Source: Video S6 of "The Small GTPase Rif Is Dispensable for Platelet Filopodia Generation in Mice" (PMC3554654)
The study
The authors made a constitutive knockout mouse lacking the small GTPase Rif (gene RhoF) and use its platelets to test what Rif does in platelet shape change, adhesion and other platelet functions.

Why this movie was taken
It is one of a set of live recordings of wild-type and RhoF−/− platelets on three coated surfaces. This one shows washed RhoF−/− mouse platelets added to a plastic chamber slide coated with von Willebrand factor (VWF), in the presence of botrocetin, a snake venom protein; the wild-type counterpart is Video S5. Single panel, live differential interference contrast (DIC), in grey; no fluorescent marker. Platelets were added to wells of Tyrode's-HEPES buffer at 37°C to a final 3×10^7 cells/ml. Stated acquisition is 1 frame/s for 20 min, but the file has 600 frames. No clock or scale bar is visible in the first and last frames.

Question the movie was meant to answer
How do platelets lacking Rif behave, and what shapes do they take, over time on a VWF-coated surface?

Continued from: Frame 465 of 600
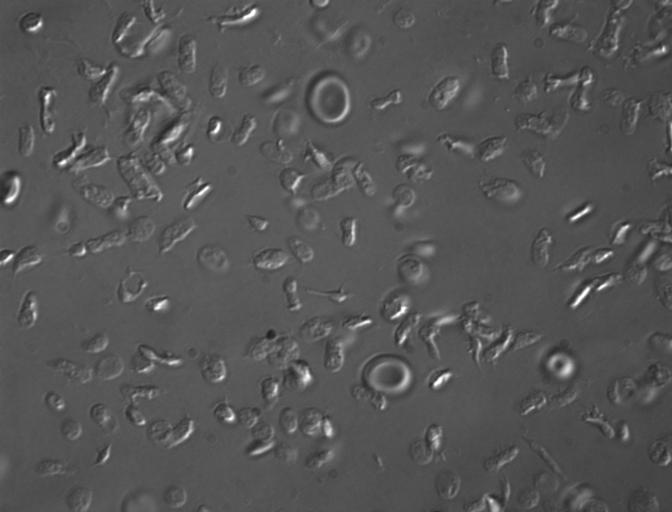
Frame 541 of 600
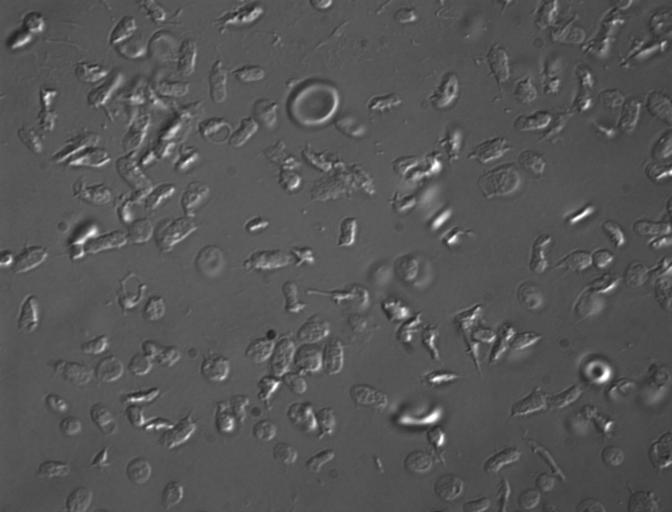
RhoF−/− platelets hold their places and keep their arms late in the recording, which again fits Rif being dispensable for filopodium-like outgrowth on VWF. Between mid-field and the centre-right group, one held platelet starts the interval rough and irregular, turns to show a round, granular face for a while, then shows short points and ends as a bent body with thin arms. It was armed before it looked round, so this is an anchored, armed cell turning over its contact rather than a fresh capture and activation. The bright, compact platelet near the drifting red cell likewise shows rim spikes early and keeps them.

The centre-right group retains the strand that hangs from it as a long, pointed arm, and the tailed body with the spindle-shaped swelling persists, both probably cytoskeleton-supported. The mid-field cells become a ragged, closely packed group, consistent with VWF bridging.

The broad granular platelet nearby shows a thin, serrated rim around its body in some frames. This may be limited flattening, tilt or overlap. The open, knobbed ring below the upper-left cluster persists, but neither cell establishes lamellipodial spreading.

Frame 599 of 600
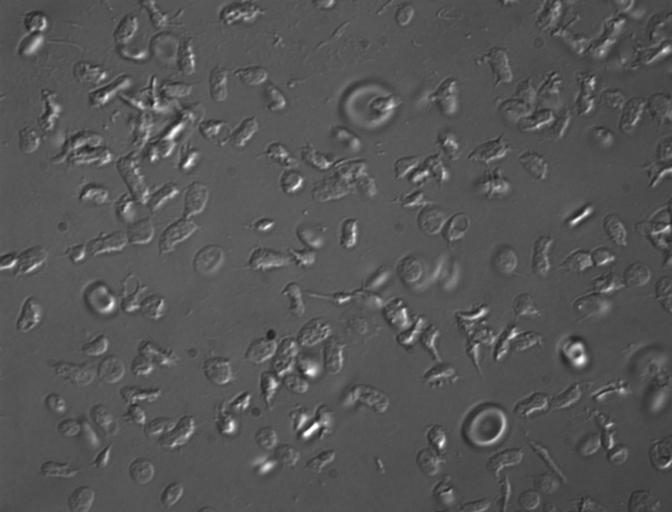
RhoF−/− platelets still arm on VWF to the end, strengthening the case that Rif is dispensable for filopodium-like outgrowth. Just beyond the centre-right group, a smooth, granular disc stays near its spot, narrows by mid-interval as it tilts, then shows fine points along one end. When its face opens again in the closing frames, the far rim is still rounded but the near edge is ragged and spiked. The spikes outlast the tilt, so GPIb-driven actin remodelling is likely, and the disc has neither collapsed nor spread. The compact spiky platelet below that group does the same: it opens from a rod to a broad face with spikes along one edge, turns on edge, and opens again. A held, armed platelet can thus keep much of its disc.

The group's long pointed strand and the tailed body with the spindle-shaped swelling persist. The broad granular platelet loses its thin rim and becomes knobbly, which argues against spreading there. The bent, armed cell between mid-field and the group alternates between bent, broad with arms, and a smoother oval with a short tail, as an anchored cell turning would.

Smooth discs remain and no clear lamellipodium forms. Whether Rif loss alters the rate or number of processes cannot be told from this recording alone.

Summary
Platelets circulate as discs held flat by a microtubule coil and an actin-spectrin skeleton. Botrocetin lets immobilised VWF engage GPIb without shear, and GPIb signalling can then remodel actin and activate αIIbβ3. Real time per frame is uncertain, so I use frame numbers.

At frame 1 the RhoF−/− platelets are sparse, mostly smooth discs or edge-on rods, many still settling. By frame 89 more have arrived; one or two held cells have shown fine processes, while free discs still tumble and anchored discs pivot on edge. By frame 161 several anchored platelets are knobbed or spiky, and a cluster has dropped onto the upper left. The area occupied by stationary cells, including their contrast halo, rises from about 8% of the field near frame 15 to 29% at 161 and 42% at 271, then more slowly. At frame 599 armed, mottled platelets are common, often in groups, beside discs that remain smooth. Activation is thus asynchronous. Red cells mostly drift past while platelets hold, which supports specific capture. Tilt made several shape changes look larger than they were, and some armed bodies (the star, the bent body, the strand and the tailed body with a swelling) came in from the buffer already shaped, so they do not count as responses to VWF.

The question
RhoF−/− platelets are captured on VWF, put out filopodium-like processes from part of the rim and stay poorly spread, with no clear lamellipodium. The best single case is the mid-field disc that is smooth to about frame 114, gains a rim point near 116 and is armed by 131. It keeps its arms to the end, and at frames 556-563 and 592 it shows a broad, unspread face with spikes along one edge. The intervals ending at 225 and 271 show similar transitions. Rif is therefore not strictly needed for thin processes. Cdc42 is a candidate substitute: platelets lacking it are reported to extend fewer filopodia on VWF [discussed in PMC3138762], and overlap between Rho GTPases has been proposed for Rif [PMC4357237].

Two sister movies help. Wild-type platelets on the same coating (Video S5) also go from smooth disc to short-armed body without a clear lamellipodium, one disc staying smooth from about frame 250 to 435 and armed by 450. RhoF−/− platelets on collagen-related peptide (Video S2) spread thin lamellipodial sheets that DIC shows plainly. So the poor spreading here belongs to the VWF surface, not to Rif loss. The wild-type field is sparser and fills earlier (about 20% by 161, then level), so these single recordings cannot compare rate, number or length of processes. DIC also cannot prove that every process is an actin filopodium rather than a membrane tether.

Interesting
1. A thin tail with a spindle-shaped swelling sinks into focus near frames 210-217, already drawn out, and keeps its length to 599. It touches a rod-like cell at first, but a gap opens from about frame 278, so it is a separate body. A long strand arrives near 180 and becomes the "pointed arm" of the centre-right group at about 293. Both could be circulating preplatelets, which can look like proplatelet shafts or barbells [PMC7614665]; two bodies joined by a thread also appear in the wild-type movie, so this need not reflect Rif loss. Arrival ready-made: fairly sure; identity: unsure. Tubulin staining would test it.

2. Processes often arise along one margin of a platelet whose remaining rim stays smooth, and the arms recur at that margin as the anchored cell tilts. Signalling or attachment may be local, or tilt may hide other arms. Fairly sure of the pattern, unsure of the cause. TIRF or fast three-dimensional imaging with labelled VWF and an actin reporter could separate these.

3. Platelets increasingly form groups, notably at the upper left and centre-right, which persist after red cells leave. VWF-botrocetin bridging, αIIbβ3, or released ADP or thromboxane could contribute, although crowding also brings cells together, and the upper-left cluster was already joined when it came down. Fairly sure some contacts are real, unsure of the mechanism. αIIbβ3 blockade, apyrase with indomethacin, and GPIb-blocking antibody would distinguish them.

